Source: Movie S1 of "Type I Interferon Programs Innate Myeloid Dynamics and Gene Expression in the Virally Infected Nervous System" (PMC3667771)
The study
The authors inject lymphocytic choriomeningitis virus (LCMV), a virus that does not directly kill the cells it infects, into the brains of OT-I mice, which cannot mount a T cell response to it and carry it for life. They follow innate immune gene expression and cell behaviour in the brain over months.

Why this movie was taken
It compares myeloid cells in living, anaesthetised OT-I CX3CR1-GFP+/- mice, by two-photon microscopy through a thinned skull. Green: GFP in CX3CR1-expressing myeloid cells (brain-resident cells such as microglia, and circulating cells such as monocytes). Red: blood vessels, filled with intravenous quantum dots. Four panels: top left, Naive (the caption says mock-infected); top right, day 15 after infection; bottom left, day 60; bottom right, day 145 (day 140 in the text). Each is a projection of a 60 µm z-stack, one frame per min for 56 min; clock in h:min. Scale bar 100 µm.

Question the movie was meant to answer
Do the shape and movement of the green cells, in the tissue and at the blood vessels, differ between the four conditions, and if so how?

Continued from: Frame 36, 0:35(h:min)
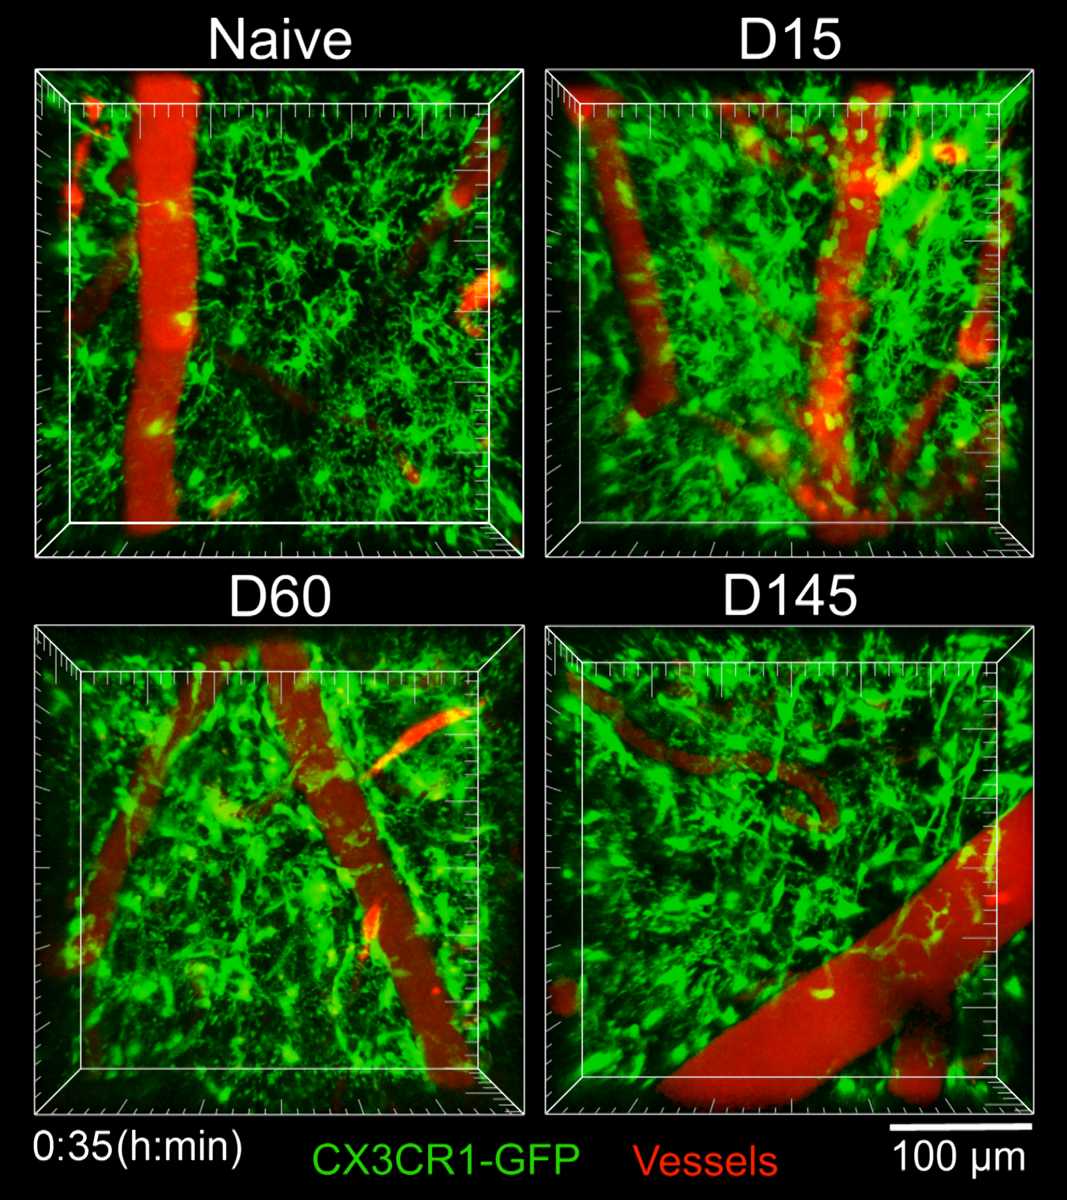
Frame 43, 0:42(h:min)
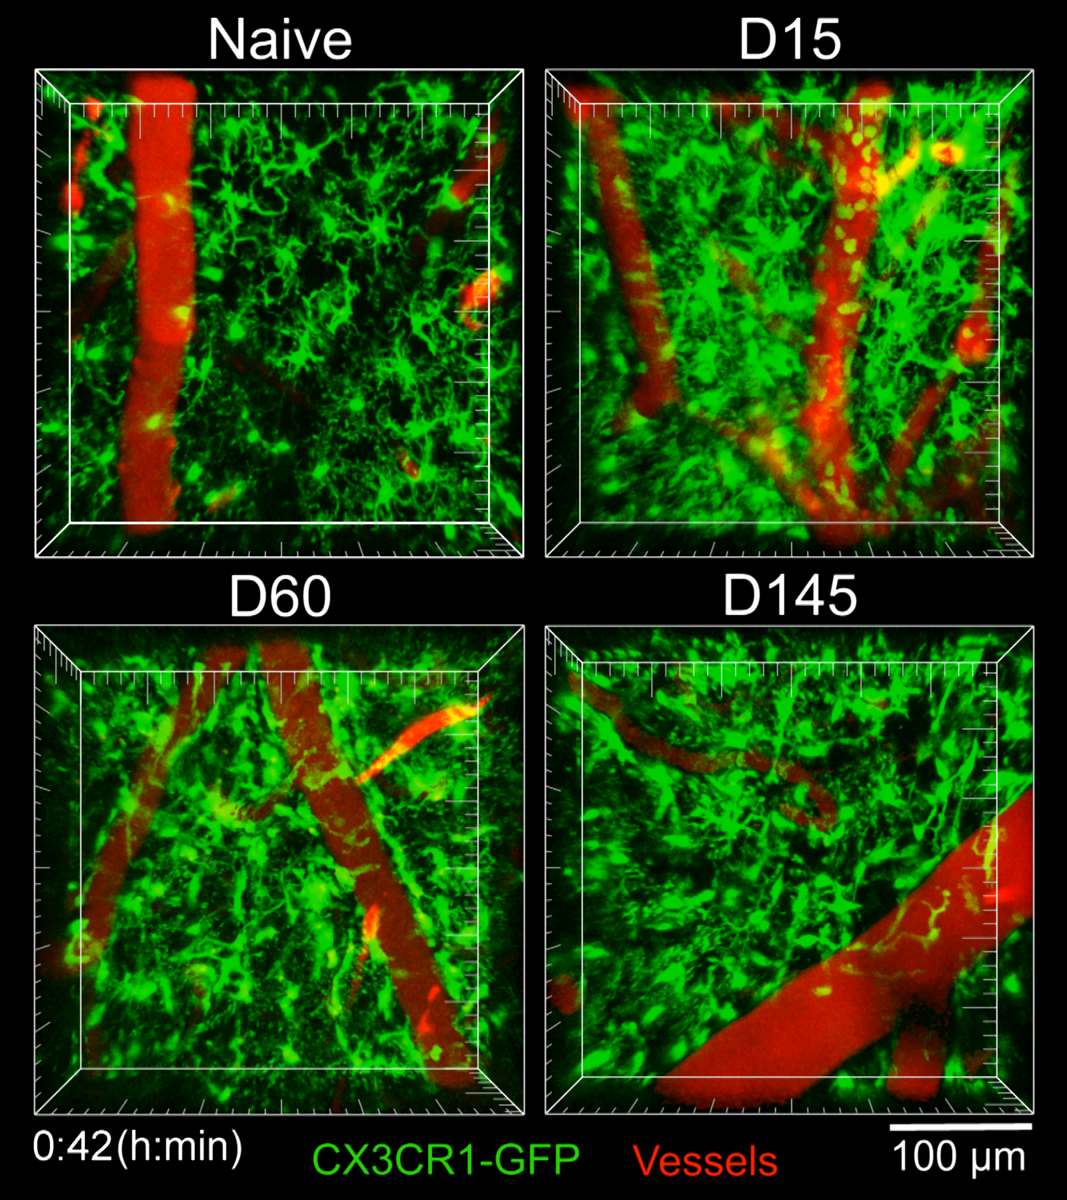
The rounded CX3CR1-GFP+ cells at day 15 are unevenly spread along the large vessel, and the unevenness shifts within minutes. The stretch leading to the junction thins out over this interval, while the far stretch stays crowded and is densely studded by the end. Most steady paths, at about 5 µm/min, still lead toward the junction, so cells have probably crawled out of this stretch faster than others crawled in, although some may have detached and brighter vessel signal could hide others. The curved cell at the junction and the crosswise bands on the neighbouring vessel hold their places. Arrivals and departures may therefore match along the whole vessel but not in each segment. No cell clearly enters the tissue.

At day 60, crawling appears too. In the last minute or two a bright, rounded cell enters view at one end of the large vessel and begins to move along it, unlike the flattened wall cells, whose outlines change only modestly. So probable monocyte adhesion has become rare here rather than absent.

At day 145, the branched cell draws in several arms and ends with a simpler, longer outline at the same site, again remodelling without travelling. The small tethered cell beside it dims, which may be focal, and the cell at the margin gives way to a looped process. The mock-infected vessel cells stay put.

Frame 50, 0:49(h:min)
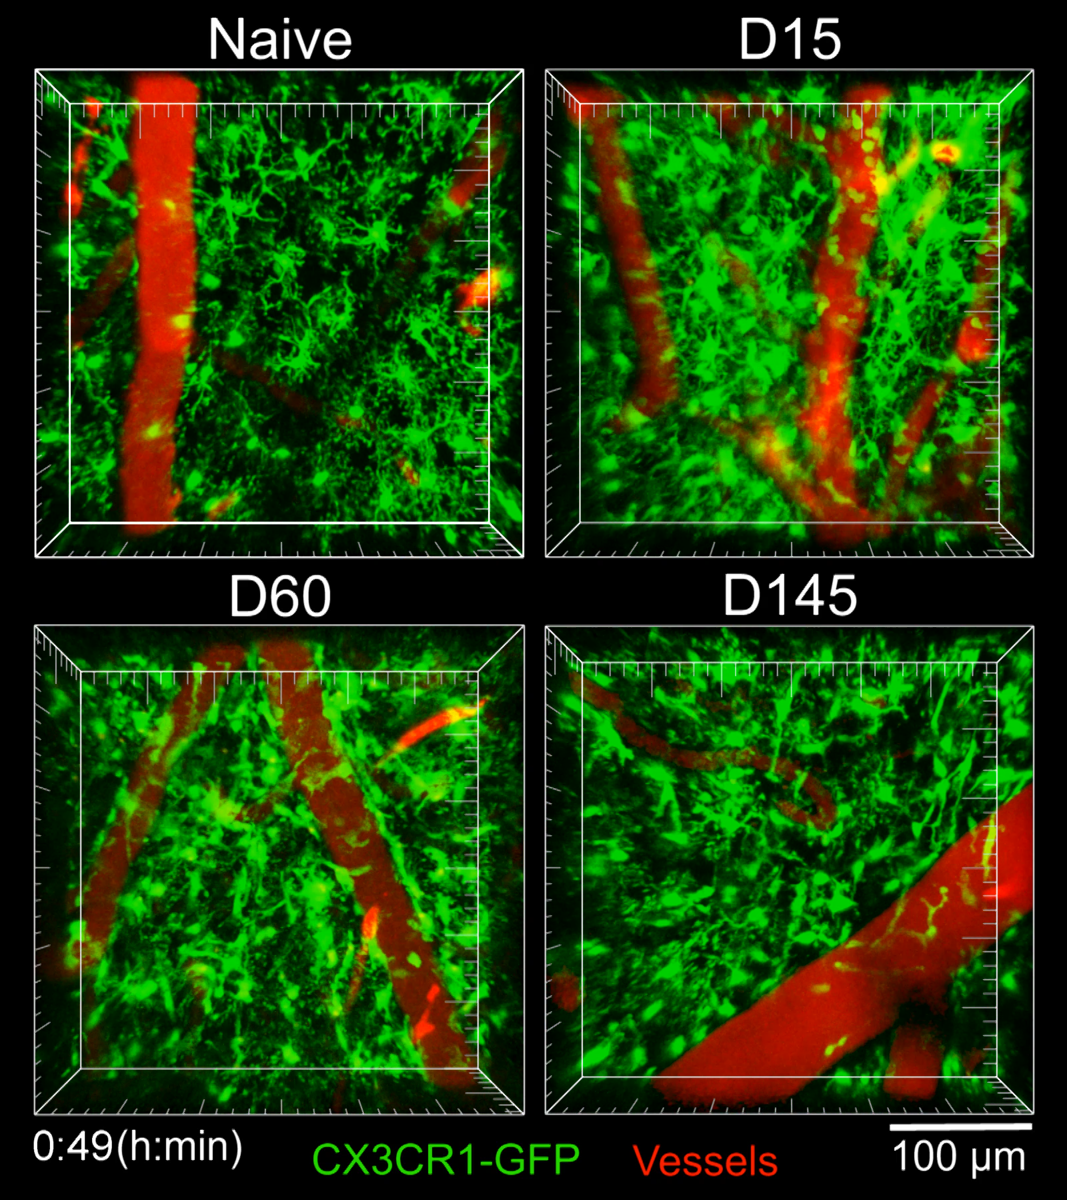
Day 60 endothelium now shows unmistakable crawling. The rounded CX3CR1-GFP+ cell that appeared at the end of the last interval travels steadily along the large vessel, about 75 µm in seven minutes, or 11 µm/min, while the flattened wall cells around it stay anchored. That is near the roughly 12 µm/min reported for patrolling monocytes in other microvessels [PMC5742122] and about twice the pace typical of the day 15 cells, so it is probably a lone patrolling monocyte.

The day 15 vessel still exchanges its rounded cells, and local crowding again proves short-lived. The far stretch remains well occupied for several minutes but ends with fewer distinct cells, several of them along the margins near the side branch. The stretch near the junction stays sparse, while the curved cell there and the crosswise bands hold their places. One sparser minute does not establish net detachment, especially as nearby microglia sharpen with a probable focal shift. I see no clear entry into tissue.

At day 145, the branched cell redraws its arms from the same site. A small elongated cell appears on the vessel wall at 0:45 and creeps about 27 µm along it in four minutes, roughly 7 µm/min, stretching as it goes.

The mock-infected brain is a useful control: a deeper capillary drifts into view, yet the three vessel-associated cells and microglial somata keep their arrangement.

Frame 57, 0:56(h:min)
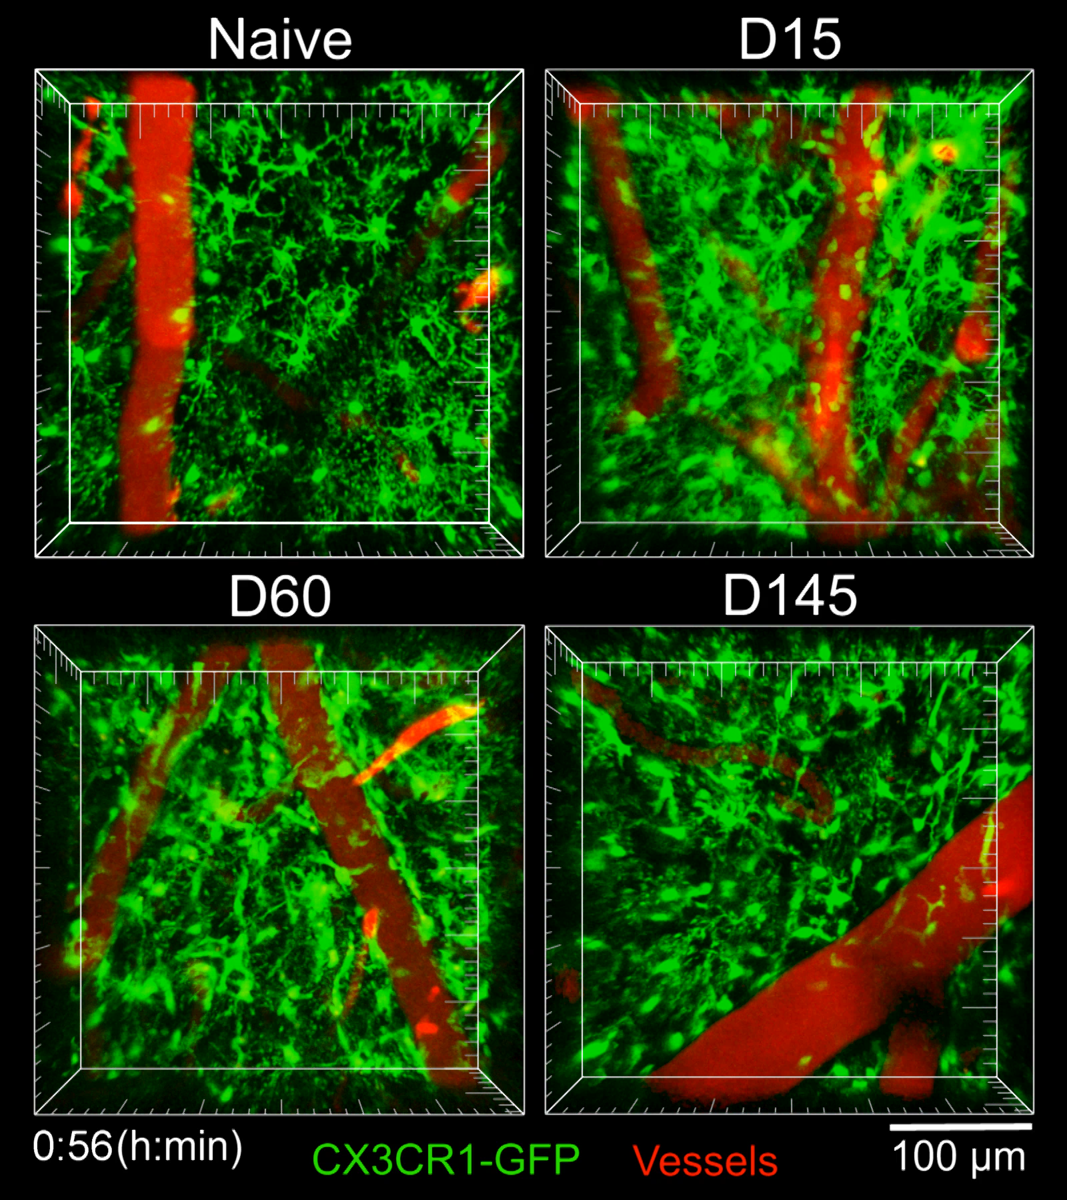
The day 15 endothelium is partly restocked by crawling. Over these seven minutes the middle and junction-side stretches of the large vessel regain rounded CX3CR1-GFP+ cells, several of which can be watched creeping in from the stretch above them, while the far stretch becomes sparser and the last part before the junction stays thin. Last interval's gap was therefore transient, and redistribution along the wall explains at least part of its filling; new capture from the blood may add to it but is not shown. The crosswise bands on the neighbouring vessel hold their places, and I see no clear entry into tissue.

At day 60, the lone rounded cell keeps its pace until about 0:54, when it reaches the vessel margin among the flattened wall cells and can no longer be separated from them. It may have stopped, passed around the vessel or crossed the wall. The side vessel brightens abruptly, probably through a focal shift.

At day 145, the branched cell again redraws its arms in place. The small cell on the wall pauses for about five minutes, then crawls on, about 14 µm in the last two minutes, so it stops and starts. The mock-infected vessel cells stay put.

Over the hour, then, dense vascular crawling marks day 15, whereas coarse microglia, mostly anchored wall cells and only occasional crawling cells mark the later stages.

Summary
Microglia survey brain tissue from fixed positions, while circulating monocytes can be captured by activated endothelium. In the mock-infected brain, small, finely branched microglia and a few vessel-associated cells hold their places from 0:00 to 0:56. At day 15, microglia are thick and crowded but their somata stay put, while rounded CX3CR1-GFP+ cells, probably adherent monocytes, crawl along the large vessel at typically 4 to 6 µm/min, mostly in one direction. One isolated cell on the neighbouring vessel covered about 140 µm between 0:04 and 0:29, while another crawled the opposite way. The stretch near the junction thinned by 0:42 and partly refilled by 0:56, at least partly by cells crawling in. I saw no clear entry into tissue. At day 60, coarse microglia persist and flattened wall cells reshape in place, but one rounded cell crawled about 130 µm between 0:41 and 0:54. At day 145, microglia remain coarse, a branched cell, probably a perivascular or meningeal macrophage, redraws its arms without travelling, and one small wall cell crept about 45 µm from 0:45. Innate activation in the tissue thus appears to outlast the dense vascular traffic, which becomes rare rather than absent.

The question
Yes, both differ, and the movie answers partly. Shape is clear at 0:00: microglia are fine and branched in the mock-infected brain but thickened at days 15, 60 and 145. Vessel-associated cells are few in the mock-infected brain, numerous and rounded at day 15, flattened or elongated at day 60, and branched or elongated at day 145. Movement differs most at the vessels: changing cell signal covers about a quarter of the large vessel at day 15 but only 2 to 3% in the other three brains, where cells mainly stay or reshape in place and crawling is limited to single cells at days 60 and 145. Parenchymal somata stay put throughout; process motility cannot be compared reliably. One field per condition, different vessels, focal drift and projection limit the comparison and leave luminal position and cell identity unproven.

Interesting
At day 15, rounded cells crowd the large vessel but are sparse on its neighbour (0:28, 0:42). On the large vessel most crawl toward the junction, while on the neighbour two cells crawl in opposite directions (0:15 to 0:21), so flow alone cannot drive them. Capture may be selective for venules or for patches of activated endothelium. The difference is clear, its cause is not. Labelling ICAM-1, VCAM-1 and arteriolar smooth muscle, measuring flow and blocking integrins would test this.

The lone day 60 cell crawls at about 10 µm/min, roughly twice the typical day 15 pace and close to that of patrolling monocytes elsewhere [PMC5742122]. Day 15 endothelium may be stickier, slowing its cells, or a different monocyte subset may be involved. With one cell this is tentative. Tracking many cells per stage with Ly6C labelling could test it.

The branched day 145 cell remodels its arms around a fixed site (0:14, 0:42, 0:56), which could be sampling of the perivascular or meningeal space. I am fairly sure of the remodelling, less of the identity. CD206 labelling and single z-planes would help.

Some elongated day 145 microglia beside the large vessel lie roughly parallel (0:42, 0:56), perhaps a rod-like state; after diffuse brain injury, rod microglia align beside neurons [PMC4022629]. This is tentative, because depth and projection affect apparent shape. Three-dimensional orientation analysis with co-staining for viral antigen and axons could test it.

